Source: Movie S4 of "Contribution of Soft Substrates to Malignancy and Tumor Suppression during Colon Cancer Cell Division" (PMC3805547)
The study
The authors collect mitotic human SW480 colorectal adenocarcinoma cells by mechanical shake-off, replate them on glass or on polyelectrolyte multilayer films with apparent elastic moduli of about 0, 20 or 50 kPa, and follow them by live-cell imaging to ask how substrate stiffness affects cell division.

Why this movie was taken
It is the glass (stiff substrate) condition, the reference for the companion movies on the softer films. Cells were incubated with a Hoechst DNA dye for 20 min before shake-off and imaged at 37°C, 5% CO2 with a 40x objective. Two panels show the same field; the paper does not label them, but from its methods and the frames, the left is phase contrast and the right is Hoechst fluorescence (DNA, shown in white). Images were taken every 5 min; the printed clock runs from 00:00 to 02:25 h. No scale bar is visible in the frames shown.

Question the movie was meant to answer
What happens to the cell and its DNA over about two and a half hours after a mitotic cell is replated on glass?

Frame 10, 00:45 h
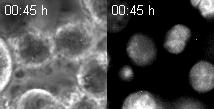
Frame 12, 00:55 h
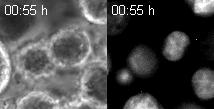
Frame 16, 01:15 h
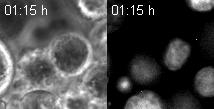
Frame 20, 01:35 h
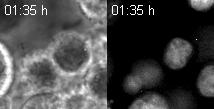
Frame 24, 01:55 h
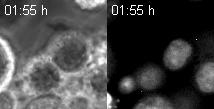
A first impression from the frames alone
The pair does not turn as a rigid body: one daughter swings round a sister whose nucleus keeps its orientation. Seen: the line between nuclei turns by about 40 degrees. The sharper nucleus moves only a short distance and its long axis keeps nearly the same lean from 00:35 to 02:25, while the blurred sister makes most of the displacement. The sharper nucleus therefore goes from a steep angle to the inter-daughter axis to nearly parallel with it. The notes treat the motion as the pair pivoting together. Inference: the sharper daughter is anchored and the other rolls round it on a flexible bridge or cell-cell contact, so the sisters differ in substrate grip. Counter-rotation of the nucleus within a turning cell, or pushing by neighbours, are alternatives.

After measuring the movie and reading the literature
One daughter cell swings around its parked sister
In the one dividing colon cancer cell filmed on glass, the two daughters first shift together, then one nucleus stays in place facing the same way while the out-of-focus sister moves nearly 30 degrees around it; why is not shown.

A cell that has just divided can move as a dumbbell, both daughters turning together, or the daughters can move past each other. In the single pair filmed on glass (1 of 1), the nuclei do the second. What cannot be tested comes first: there is no adhesion marker, membrane marker or z-stack, so unequal grip is untested. One test that could be run, whether the pivot cell's body turned, leaned against a still body: 9 of 11 phase-texture chains ended turned in the same sense as the pair, though the matches were poorly separated.

I tracked the sharp nucleus and fitted the blurred one separately from the bright debris beside it. The two stay about 37 px apart. Their joining line turns 40 degrees from 00:35 to 02:25, in two parts. Until 01:15 both shift downwards, 12 and 20 px, with 13 degrees of turning; some of this may be drift, and it contradicts a fixed pivot for that period. After 01:15 the sharp nucleus parks (net 1.3 px) while its sister travels 16.7 px, as expected for a 27-degree arc.

The parked nucleus does not turn with the pair. Its outline is a poor compass because it rounds as chromatin decondenses, but its internal Hoechst pattern registers best at -6 degrees between frames 16 and 30, while the axis turns +27. A synthetic turn was recovered correctly. Matches starting before frame 10 are unreliable, and in telophase (frames 5-8) the same chromatin plate turned about 40 degrees.

Two readings remain: a held cell with its sister slipping round it (about 40%), or a turning cell body whose nucleus stays put (about 30%). Crowding is also open, since the left neighbour advances about 20 px. For unequal hold, the sisters' different focus suggests different heights, and Ganguli et al. report that replating mitotic cells increases asymmetry and that tilted Ras-V12 divisions leave only one daughter attached. Against it, the pivot daughter stays round.

Of five companion movies, one (S6, 20 kPa) shows a daughter swinging about a nearly stationary sister, too blurred to score nuclear orientation; earlier in S6 a nucleus did follow the axis. S5 shows no parked sister. The others are untestable.

The source paper does not discuss daughter motion in the parts read, and Figure 3A stops at 01:00, before the pivot. Post-anaphase turning linked to one daughter's contact is known in mouse epidermis. This is a real, modest, single-pair instance of a known kind.

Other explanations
1. The pivot cell's body turns with the pair while its nucleus lags or counter-rotates (about 30%, raised on rechecking). For: phase chains from frame 14 ended at +24, +24, +33, +30, 0 (lag 1), +12, +33, +30 (lag 2), +36, -3, +51 (lag 3), against an axis change of about +30. Against: alternatives are often almost as well correlated, several chains depend on a jump at frame 24 (r about 0.5), and the halo can follow the contact. Unresolved.
2. Pushing or crowding by neighbours (about 20%). For: the left cell's edge advances about 20 px and the right nucleus moves +11,-9; debris touches the moving daughter. Against: the left cell also advances before the clean pivot. Can combine with unequal grip.
3. Rigid-body turn, nucleus included (about 5%). Against: internal nuclear texture shows no co-rotation in frames 16-30.
4. Stage drift, focus change or segmentation artefact (about 5%). Against: one sister moves relative to the other. Drift may account for part of the frame 8-16 translation, and out-of-plane tilt probably contributes.

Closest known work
Nearest: PMC7614879 (Ganguli 2023), opened. Same: tilted spindles leave one daughter attached and the other not; dislodged and replated mitotic cells divide more asymmetrically; realignment follows in controls, while Ras-V12 cells fail to correct. Differs: MCF10A with inducible HRas-V12, measured as spread-area ratio and x-z tilt. Left as new: an in-plane swing round a parked sister with measured nuclear non-rotation, in one pair; not described in the passages I read.
PMC6959978 (Lough 2019), passages opened. Same: the daughter pair's axis turns after anaphase, its direction correlated with one daughter's basal contact. Differs: mouse epidermis, mostly within 30 min to 1 h, relative to the basement membrane.
PMC5702049 (basal tethering and sister separation): abstract opening only, not opened.
PMC10104879 and PMC4949487 (mitotic integrin adhesion; focal adhesions and spindle tilt): search openings only, not opened.
Cell-doublet and nuclear-rotation searches returned nothing close.

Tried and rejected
Nuclear long axis as the only rotation marker: rejected because the nucleus rounds up; replaced by texture registration with a synthetic-rotation control. Phase-texture rotation of the pivot cell's body: 11 chains ended between -3 and +51 deg, 9 of them at +12 or more; too unstable to measure an angle, but reported because it leans against a still cell body. Neighbour-based drift subtraction: rejected because neighbours move independently. The first S5 tracker lost the nuclei after frame 21 and was replaced; S5 texture chains had weak links (r 0.61-0.67) and carry no claim. S5 frames 28-31 and the last frame of main, S2, S3 and S6 are exact duplicates.

